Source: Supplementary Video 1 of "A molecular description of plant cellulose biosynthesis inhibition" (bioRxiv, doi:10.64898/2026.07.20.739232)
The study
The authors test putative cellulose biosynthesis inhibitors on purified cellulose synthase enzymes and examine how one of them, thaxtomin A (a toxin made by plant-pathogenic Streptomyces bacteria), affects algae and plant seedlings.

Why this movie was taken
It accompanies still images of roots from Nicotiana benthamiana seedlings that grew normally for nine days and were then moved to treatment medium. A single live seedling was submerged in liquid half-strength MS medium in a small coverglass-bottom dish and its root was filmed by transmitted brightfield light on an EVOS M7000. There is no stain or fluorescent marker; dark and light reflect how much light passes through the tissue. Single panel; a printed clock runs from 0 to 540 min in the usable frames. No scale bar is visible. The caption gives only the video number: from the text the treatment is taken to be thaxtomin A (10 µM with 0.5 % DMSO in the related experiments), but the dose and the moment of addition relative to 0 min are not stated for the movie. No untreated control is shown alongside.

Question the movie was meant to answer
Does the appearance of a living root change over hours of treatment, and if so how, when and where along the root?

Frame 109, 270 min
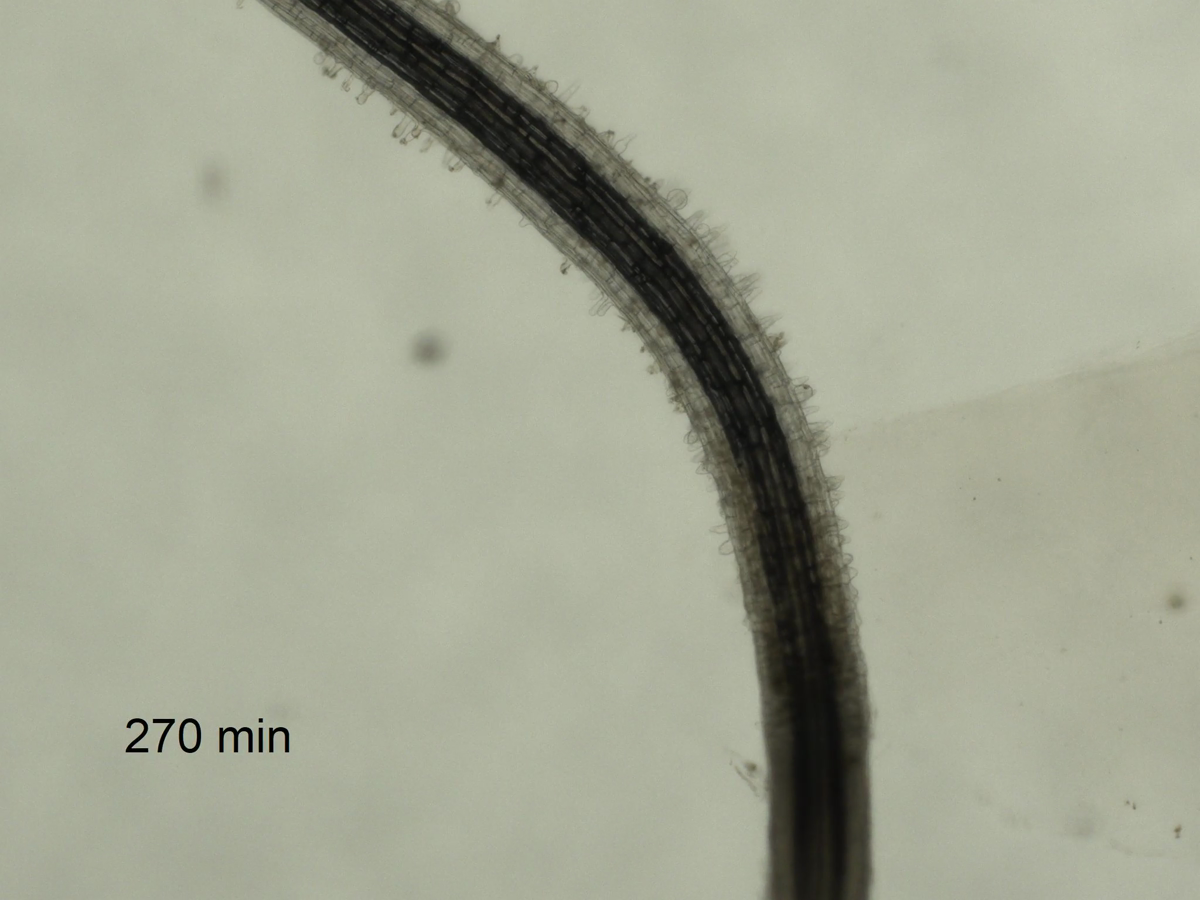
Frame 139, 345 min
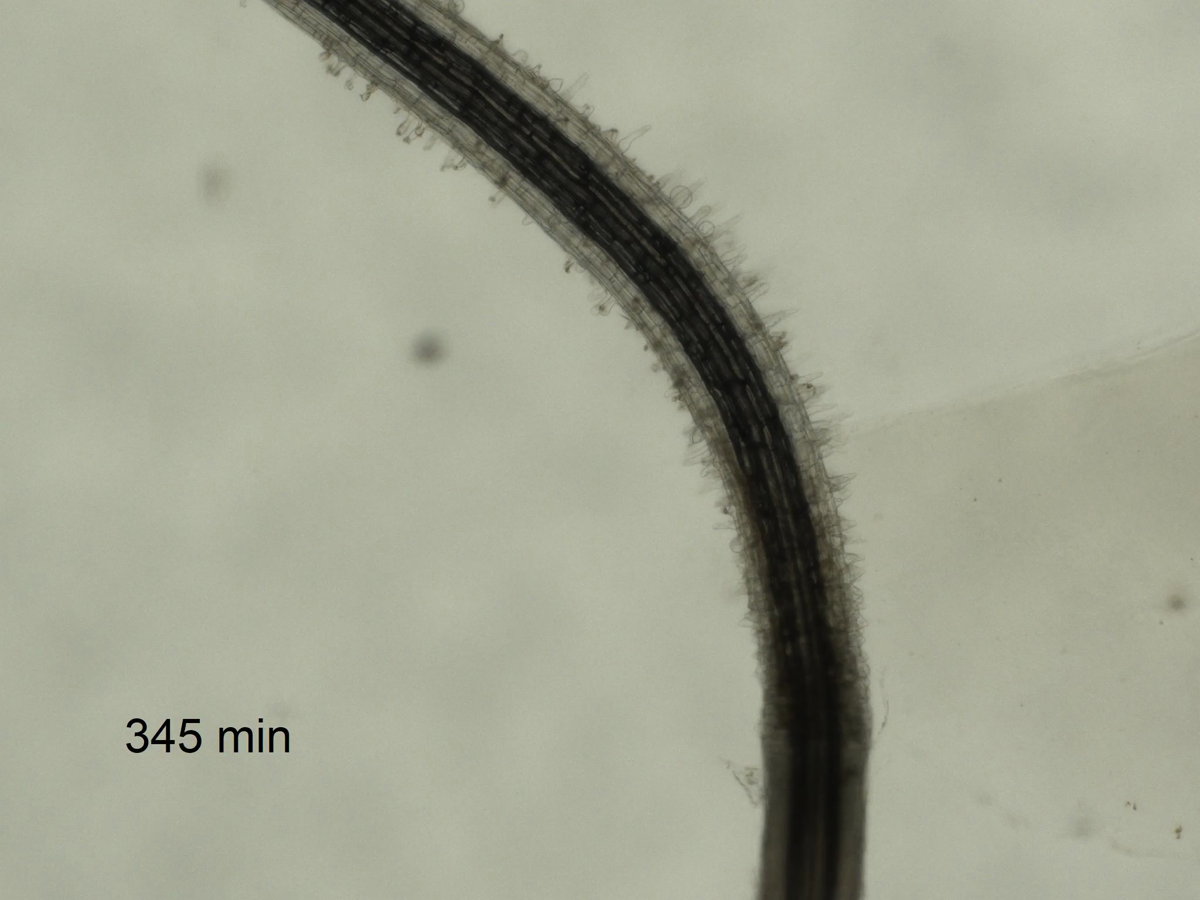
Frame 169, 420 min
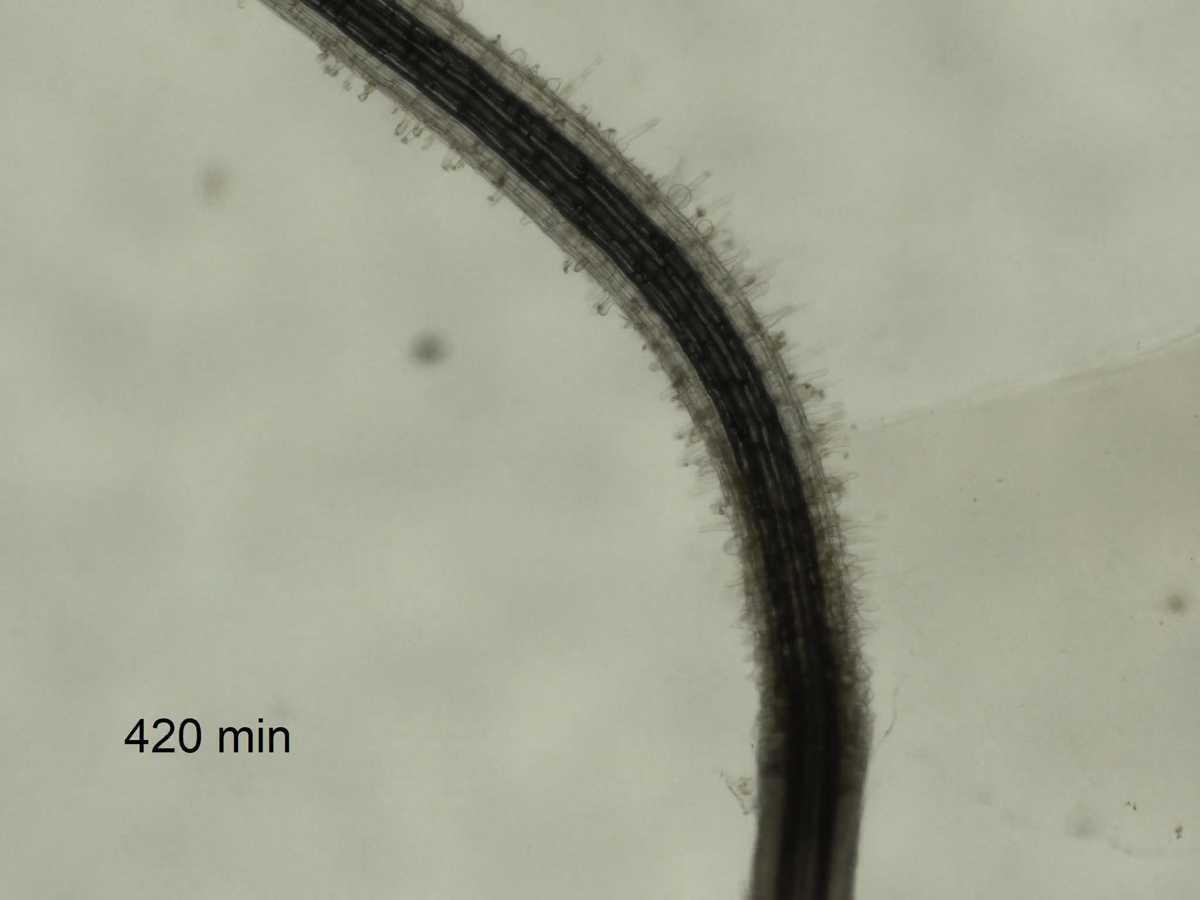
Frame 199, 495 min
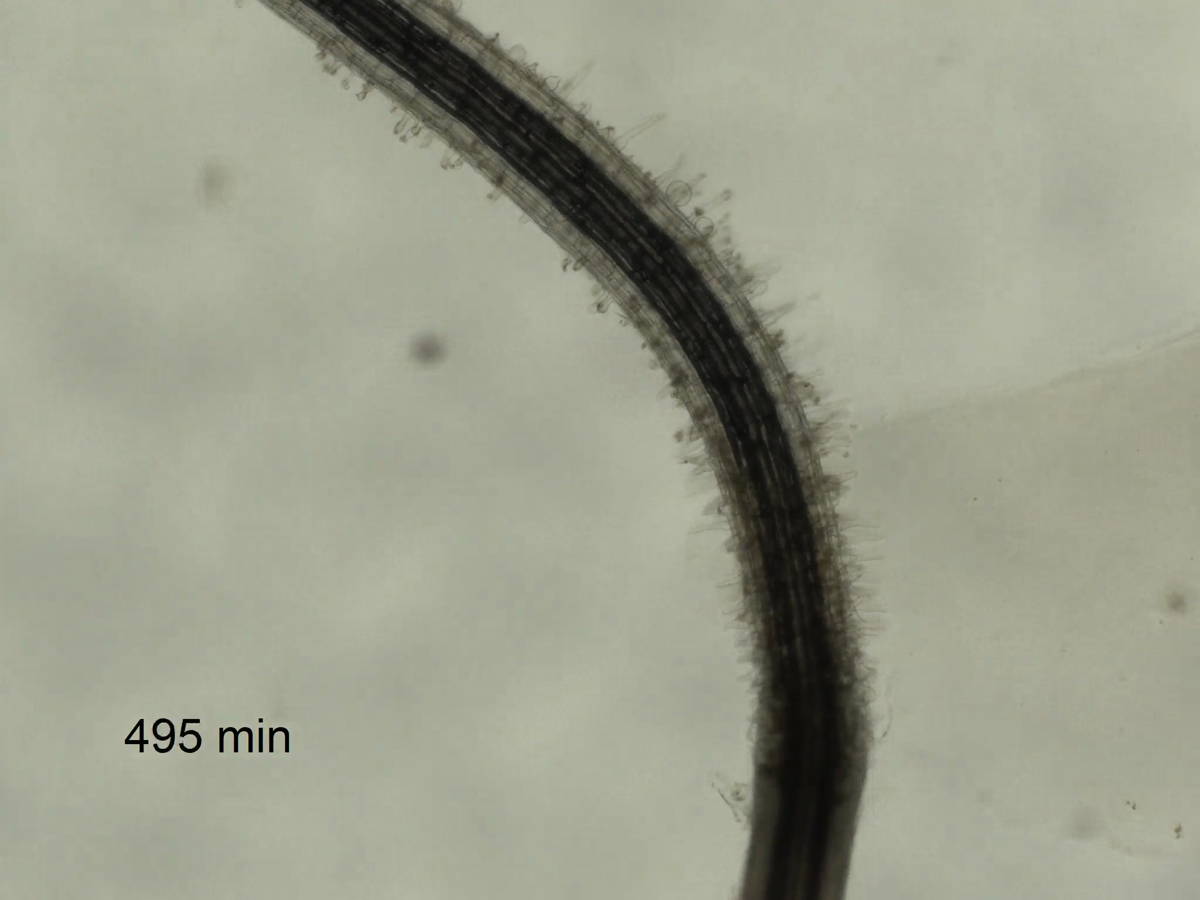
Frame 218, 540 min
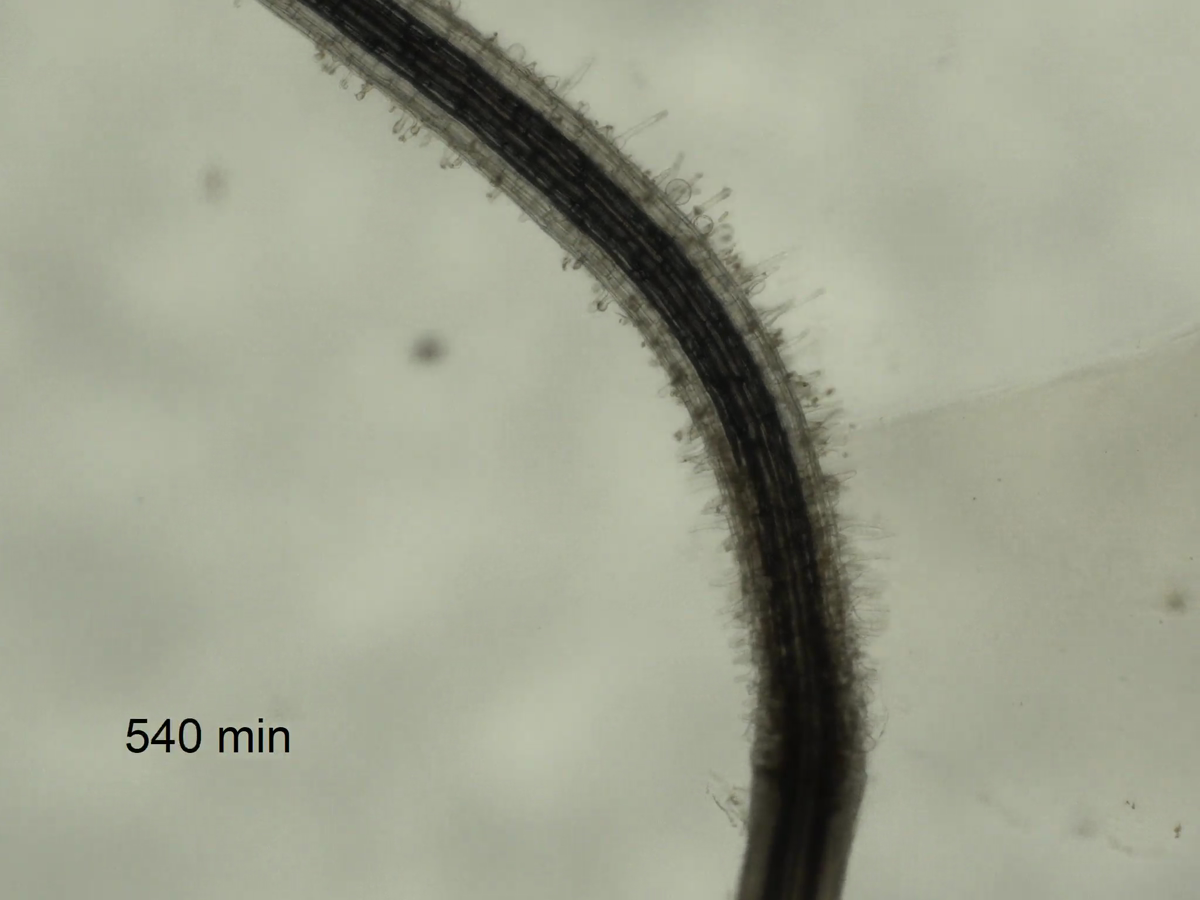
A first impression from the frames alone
A sharp, tissue-fixed boundary separates browned and paler tissue. Seen: browning deepens up to an abrupt limit. A small outward step on the outer flank is hinted at by about 255 min and clear later. By 540 min the limit stays with the same tissue while tissue beyond remains paler. Inference: cells shootward of it may have been in a sensitive state of rapid expansion when exposed, whereas younger cells were less sensitive or developed under altered conditions. It would then record the elongation-zone edge at the time of injury.

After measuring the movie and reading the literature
Root browning limit advances stepwise, then holds
On one side of one root taken to be exposed to thaxtomin A, the sharp tipward edge of browning was not one fixed line: it appeared at three successive places in the tissue, each nearer the tip, and the last held for the final two and a half hours.

What was not shown comes first. Tissue that stretched more after 120 min did not darken more, on either flank. There is no untreated movie, no change in time of addition and no viability stain. So any tie between browning and cell expansion, and the toxin as cause, stay inferences from one root.

The first reader saw the browned zone end at a sharp, tissue-fixed boundary from about 255 min and suggested that it recorded the elongation-zone edge at injury. I straightened the root, corrected for changing brightness and followed tissue along both flanks.

On the left flank the limit is sharp, but it is three successive edges: at 262-265 px by 180-240 min, 303-308 px from 270 min and 355-365 px from 390 min. In tissue coordinates at 120 min these are 259-262, 289-290 and 315. All three stay with their tissue within 3 px, and each new one lies nearer the tip. Three tracker settings agree. The last holds for 150 min, which is the part of the observation that is right. The right flank moves the same way but not cleanly: 6-7 of 25 points darken against 19 of 25 on the left, order is not significant, and a dark mark present from the start gets in the way. The clean count is therefore one flank of two, in one root. The outward step is clear only late and lies some 40 px tipward of the left limit.

Growth slows from about 30 to 10 px/h, and the zone of fastest stretch moves tipward from about 200 to 350-370 px. The brown limit stays near or shootward of it. The most tipward tissue hardly stretched and stayed pale. But several strongly stretched points also stayed pale, and some tissue kept stretching after it darkened. The last limit lies roughly at the tipward shoulder of the early elongation zone, so the reader's idea survives in part: a fate set at exposure and shown late is possible, as is a signal spreading between neighbours. What fails is that the limit seen at frame 106 was already the final one.

The paper reports browning tightly localised to the elongation zone, and Fig. 6a shows the sharp limit at 24 h, absent in DMSO. I found no account of its advance; two supplementary root figures could not be opened. The nearest paper describes low-pH death spreading from the transition and early elongation zone toward the meristem. What remains new is small: tissue-fixed steps on one flank of one root.

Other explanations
1) Fate set once at exposure (the reader's reading), colour appearing later toward the tip. About 0.25. For: the last edge is near the early elongation-zone shoulder and holds 150 min; expansion rate after 120 min does not predict darkening. Against: the visible limit passed two earlier places, so the early limit (frame 106) does not mark that zone edge; darkening of tipward blocks came hours later.
2) Signal spreading from browned neighbours, independent of growth. About 0.2. For: tipward order on the left and no link between stretch and darkening. Against: the limit keeps near the moving stretch peak, though both moving tipward could be coincidence.
3) Focus, shadow or contact point. About 0.1. Against for the left edges: brown in colour, moving relative to the camera, fixed to tissue. For on the right: patchy density and a dark mark; a dark patch near the change from clear to dense tissue is also visible in the DMSO still, so such a patch need not be injury. Debris, bending and a focus change before 105 min limit width and early readings.
The above are alternatives for the pattern. Separately, for the cause: mounting, light or submersion stress instead of toxin, about 0.1; no control movie, but the DMSO still at 24 h is not browned.

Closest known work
Nearest: PMC7582640 (passages read): in Arabidopsis at low pH, Evans blue shows death in transition and early elongation zone at 2 h, progressing toward the meristem at 3 h. Same start zone and tipward direction; different stress and readout, fixed time points. Left as new: blocks fixed to tracked tissue, for browning in a root taken to be thaxtomin-treated, clean on one flank.
PMC13419706 (source; passages read): location and sharp end state; no kinetics of the limit.
PMC13693455 (passages read): indaziflam swells and bursts elongation-zone cells, division zone looks normal; no browning front.
PMC3853581 (passages read): 4-6 h isoxaben alters elongation-zone, not meristem, microtubules; no browning.
PMC9737112 (passages read): thaxtomin browning in potato tuber reflects phenolics more than death; not roots.
PMC3655924 (passages read): thaxtomin slows root growth, with hypertrophy and necrosis; no boundary seen in the passages.
PMC6873746 (passages read): thaxtomin and isoxaben kill cultured cells; not roots.

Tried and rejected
Stretch as predictor of darkening: tested on both flanks with three windows, no relation. An earlier wording, that tissue stretches and then browns, was dropped: left 302-314 went on stretching after darkening.
Automatic limit from brown index and a noise threshold: jumped between edges, replaced by peak-by-peak density steps.
Tracking across 75-120 min: implausible jumps at the focus change, so tissue coordinates start at 120 min. The 0-15 min shift was not used.
Width as early swelling measure: rejected for debris and root hairs.
Right flank: tracker and dark-mark ridge differ by up to about 14 px at 540 min; with small windows some right points give stretch below 1 (0.75-0.95), so its growth field is unreliable.
No micron scale assigned. Edge width (10-90 %) output was cut off and is not reported.

